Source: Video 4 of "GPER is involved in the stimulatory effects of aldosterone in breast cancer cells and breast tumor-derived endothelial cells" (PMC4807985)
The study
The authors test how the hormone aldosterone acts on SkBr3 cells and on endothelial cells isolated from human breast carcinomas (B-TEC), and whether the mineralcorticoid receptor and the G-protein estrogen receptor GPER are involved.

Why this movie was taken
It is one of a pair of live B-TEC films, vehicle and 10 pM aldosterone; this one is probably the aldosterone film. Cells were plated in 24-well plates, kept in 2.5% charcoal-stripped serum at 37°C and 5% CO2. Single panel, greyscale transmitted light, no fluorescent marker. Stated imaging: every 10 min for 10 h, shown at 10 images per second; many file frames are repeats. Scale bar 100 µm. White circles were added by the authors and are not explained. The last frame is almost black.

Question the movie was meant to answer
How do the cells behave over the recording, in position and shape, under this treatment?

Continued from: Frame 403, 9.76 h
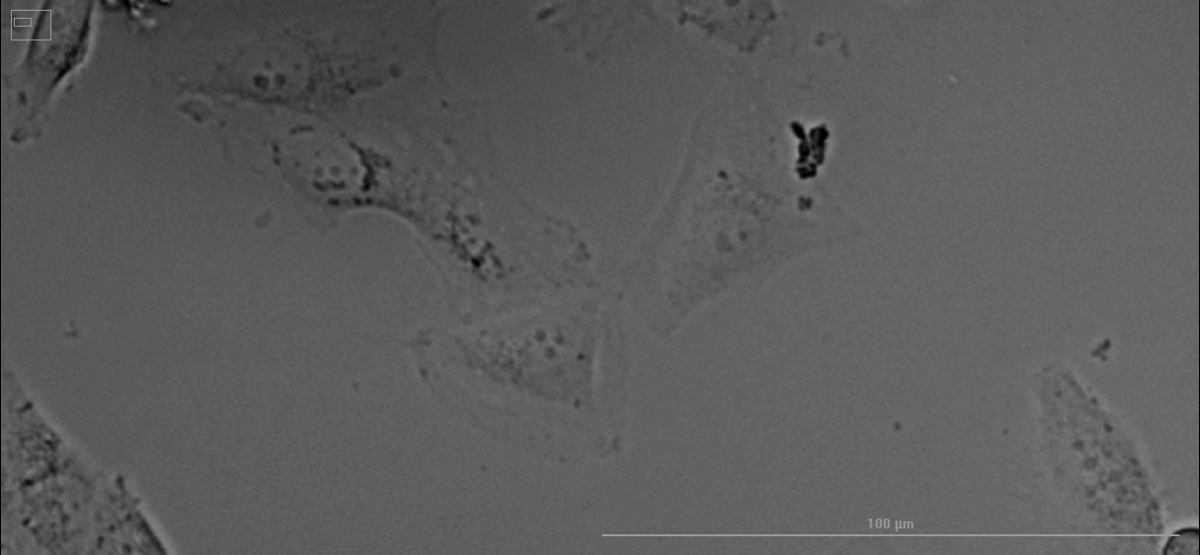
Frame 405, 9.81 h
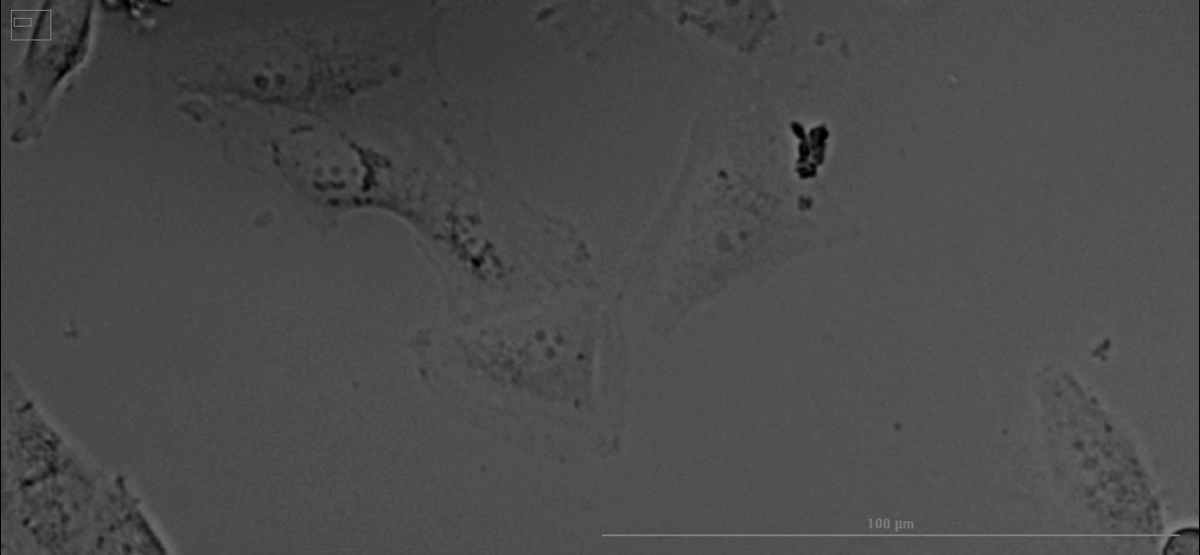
The cells do not change over these 0.05 h. Nuclei, granules and margins keep their places, so this is probably still the same held exposure, with only the fade-out lowering contrast.

The held view does show that the cell that reeled in its arm is thicker along one flank than the other. Its granular cytoplasm reaches almost to a sharp, nearly straight margin on the side facing the small debris, while the opposite flank keeps a pale, granule-poor strip a few micrometres wide. That strip is probably residual lamella, too thin for organelles to enter. The straight flank may be under actomyosin tension, but without an actin or adhesion marker that is a guess. A still view also cannot tell whether the thin flank would become a new front.

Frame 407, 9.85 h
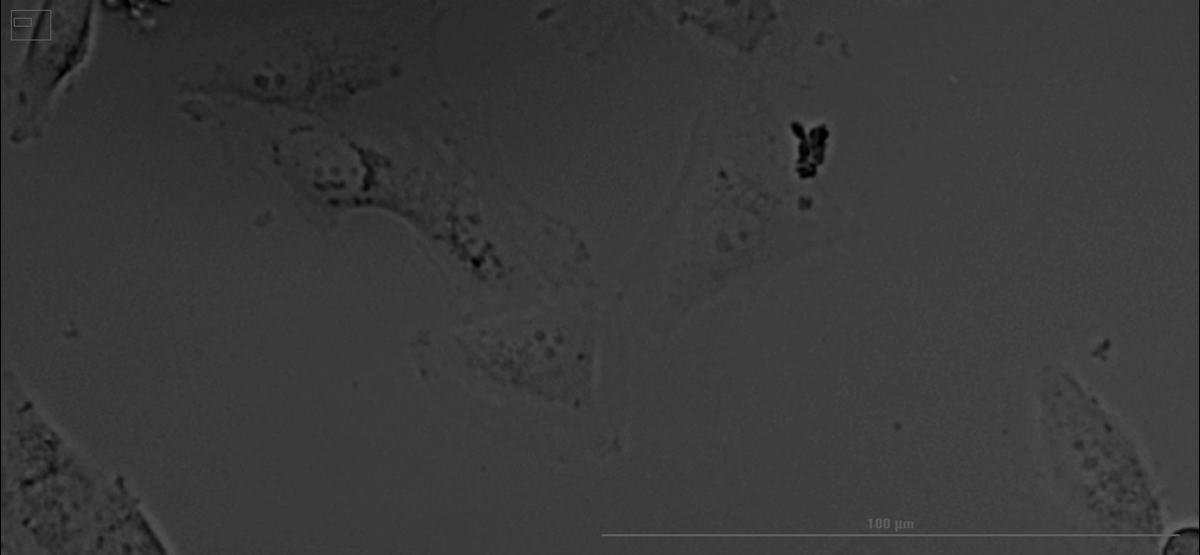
The cells do not change over these 0.05 h. Nuclei, granules and margins keep their places while the picture dims evenly, so this is probably still the same held exposure and says nothing new about motility.

The held view does refine the crescent cell's concave edge. The margin is steep and refractile where it passes close beneath the nucleus, then continues toward the triangular cell as a much fainter line, diverging from the granule-rich cytoplasm. The cell therefore seems to have one continuous curved border, thick beside the nucleus and thin farther out, where a lamella fills the space. A contractile actin arc anchored at both ends would fit this shape, but the thick part could simply reflect the height of the nucleus and surrounding cytoplasm. My earlier reading of the darkened edge as a reinforced actin bundle therefore remains only a guess without an actin marker.

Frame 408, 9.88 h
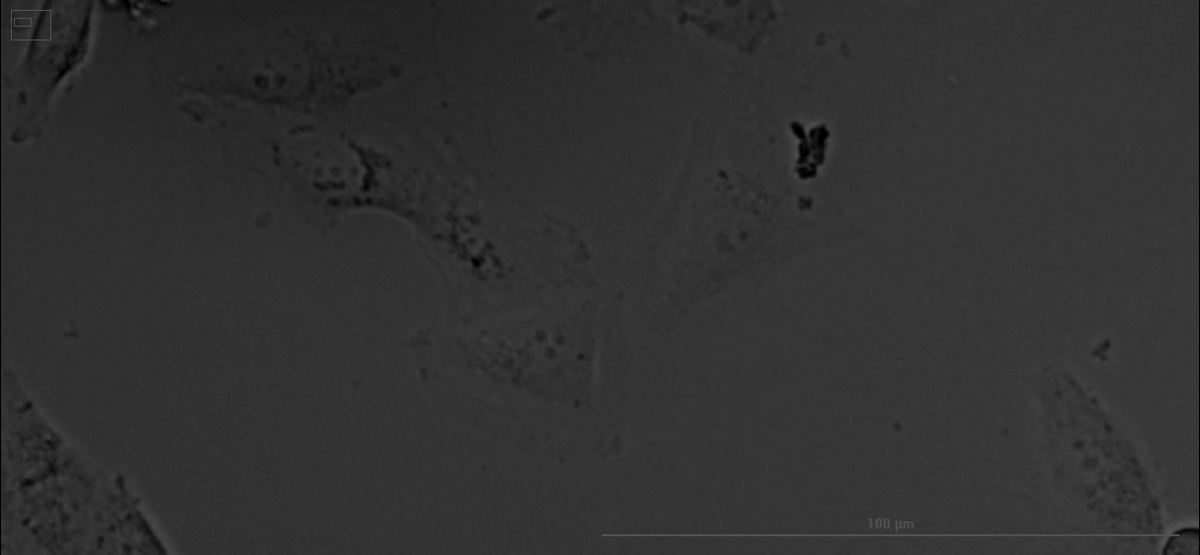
The cells do not change over these 0.03 h. Nuclei, granules and margins keep their places while the picture dims, so this is probably still the same held exposure and adds nothing about motility.

The held view does show how the triangular cell is spread. Its granular cytoplasm and nucleoli occupy a compact wedge with a straight, sharp flank facing the debris-side cell, while a nearly organelle-free lamella continues beyond the wedge to a faint outer margin and small dense tips. Such a broad, thin skirt probably gives the cell many adhesions around its edge, which would fit its low net travel, though adhesions cannot be seen here. This sharp flank is not the taut edge that faded by 7.89 h. That edge faces the crescent cell and is still faint while the other flank stays crisp in the same view, so focus alone does not easily explain it and lower contractility there remains plausible.

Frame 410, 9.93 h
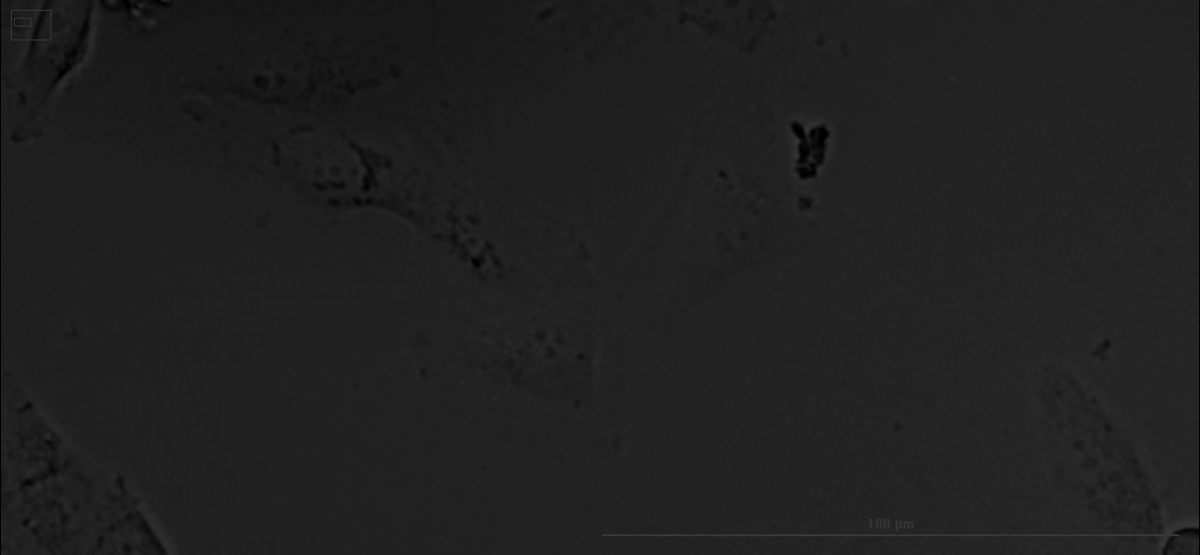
The cells do not change over these 0.05 h. Nuclei, granules and margins stay in register while the picture dims, so this is probably still the same held exposure and cannot show whether movement continues.

The held view does show that the crescent cell's organelles are distributed unevenly around its nucleus. The heaviest bar and most other granules lie on the side facing the long cell body, while only a few short rows mark the side toward the small dense tip. In other endothelial cells, the centrosome and Golgi often sit ahead of the nucleus and microtubule transport gathers vesicles near them, so this asymmetry may reflect an internal polarity axis. Its net travel is small, so such an axis, if present, was not enough to move the cell. The nucleus may simply leave more room for organelles on that side, and no centrosome or Golgi marker is available to decide.

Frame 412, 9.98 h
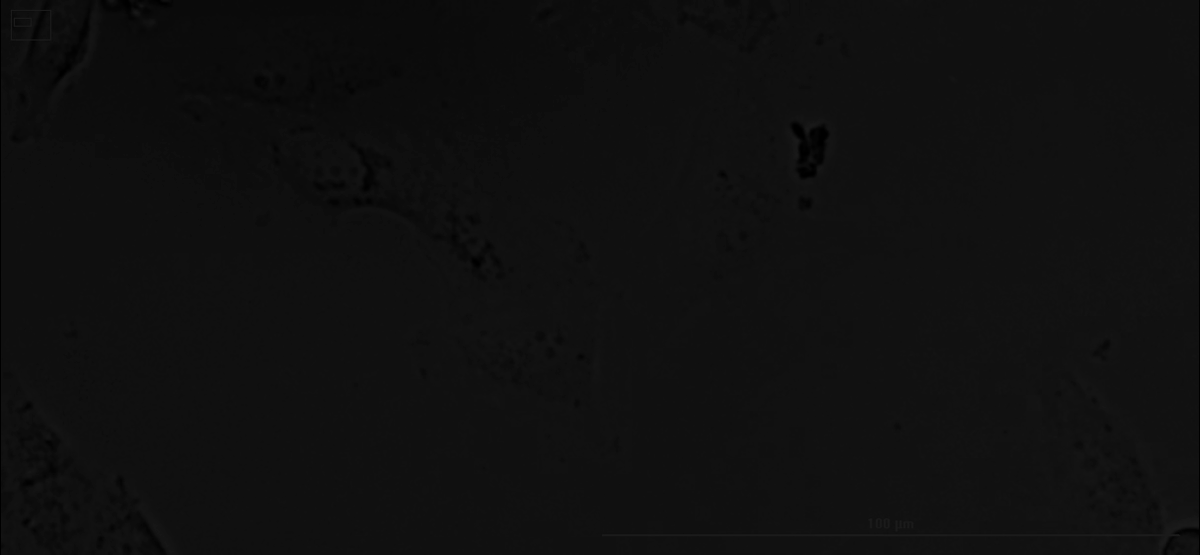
The cells do not change over these 0.05 h. Nuclei, the crescent cell's granule bar and the refractile margins keep their places, so this is probably the same held exposure at the end of the fade-out. The outer skirts of the triangular and debris-side cells fade from view because those lamellae are thin and give little contrast, not because they retract.

In the cell that reeled in its arm, dark granules still reach close to the withdrawn tip, beside the sharp flank. A broad, actively protruding lamella usually excludes organelles, so this fits a collapsed former front better than a new one, though a still view cannot exclude a very thin margin lost in the dimness. The tip's narrower outline here is probably lost contrast along the pale flank, so it does not overturn the earlier blunting. The film therefore ends without evidence of renewed protrusion or of an aldosterone effect.

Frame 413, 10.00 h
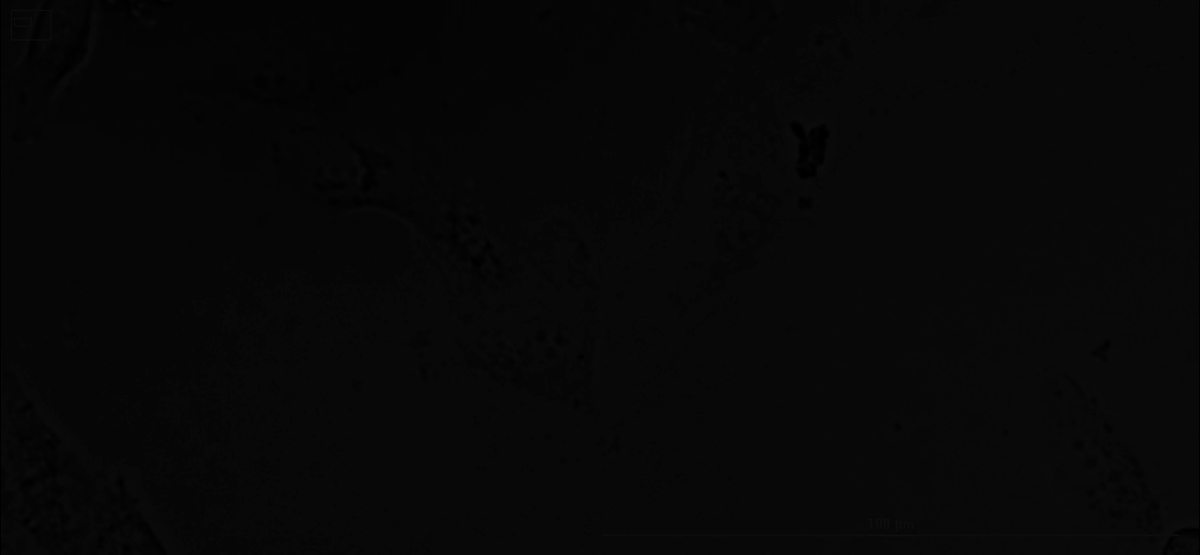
The cells do not change over these 0.02 h. Nucleoli, granules and the crescent cell's concave margin keep their places, so this is probably the same held exposure, now almost black. The lost outlines are not retraction.

What survives the dimming is the thickest or densest material. Three nucleoli remain in the crescent cell's nucleus and two in the thin neighbour beside it. Nucleoli normally disassemble in mitosis, so both cells were probably in interphase, still making ribosomes and not preparing to round up.

The crescent cell's dark bar hugs the nuclear border with a bright rim on its inner side. A steep nuclear edge or fold could refract light this way, so the bar itself may not be vesicles, although the separate granules still fit organelles.

The film ends with uneven motility among these cells: repeated repolarisation in two and stable anchorage in others. Whether aldosterone contributes needs the vehicle film.

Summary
These cells, probably tumor-derived endothelial cells, move by balancing actin-driven protrusion, adhesion and myosin contraction. None of these was labelled, so each is inferred from shape.

One circled cell, initially club-shaped, kept changing its front. It snapped in its rear at 1.99–2.23 h and fanned out a lamella by 3.96 h. It then withdrew that lamella at 4.59–4.81 h while its former tail advanced. It left view almost completely by about 6.5 h; a spindle that was probably the same cell re-entered at that spot, rounded by 7.89 h and respread by 9.22 h, apparently without dividing.

The other circled cell lost arms by 1.99 and 4.8 h, extended a far tip by 6.55 h, then reeled it in by 8.54 h and ended compact. Through these changes its nucleus kept moving away from the anchored cells.

The crescent, triangular and debris-side cells reshaped their margins but stayed within roughly 5 µm of their starting positions relative to the debris. The thin neighbour behind the crescent cell, partly out of view, slid its nucleus about 15 µm. After about 9.6 h the frames appear to be a held, fading image.

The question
The movie partly answers it. It clearly shows that behaviour differs between cells: two repolarise, protrude and retract, while the central cells remain spread and anchored. Comparing 0.00, 5.22 and 9.66 h shows this. Measured against the debris, the multi-armed cell ends about 40 µm from its start. The spindle cell's net travel is uncertain because it left view.

The whole field drifts by up to about 25 µm from its start, so the fixed circles misstate displacement. In the film that is probably the vehicle control, three well-visible cells, one of them a spindle, hold their nuclei within about 5 µm and none snaps in or reverses. That fits more movement under aldosterone, but each film shows one small field, the circled cells were chosen by the authors, and anchored cells occur in both, so the effect is not established. The films also hold different numbers of exposures (about 80 here, 45 in the control), neither matching 10 min over 10 h, so times and rates are approximate and should not be compared closely.

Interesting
1. In this film the movers start apart, whereas the anchored cells lie close together with nearly touching or overlapping lamellae. Contacts may restrain migration. The spindle cell's reversal is a poor example of contact inhibition of locomotion, which in other cells begins with contact and collapse of the protrusion there (PMC4761371), because a clear gap of several micrometres separated it from the crescent cell. Confidence is low, with so few cells. Test by imaging VE-cadherin, varying density, and blocking or depleting it while tracking many cells.

2. The spindle cell's tail began advancing by 4.17 h, before its old lamella snapped in at 4.59–4.81 h. A new front may therefore compete with the old one before its adhesions fail, rather than forming because they fail. In other cells, local Rac-driven protrusion raises membrane tension and activates Rho at the opposite side (PMC13279283), which would give this order. The order is fairly certain; the mechanism is not. Test with Rac and Rho biosensors, paxillin imaging and local Rac activation.

3. The crescent cell kept its concave edge for the whole recording, with dark material beside its nucleus throughout. A stable actin arc could hold it in place, and the material could be clustered organelles or partly a nuclear fold. The persistence of both is clear; their identities are guesses. Test with actin and myosin labels plus laser cutting of the arc, and with lysosome, lipid-droplet and nuclear-envelope markers.

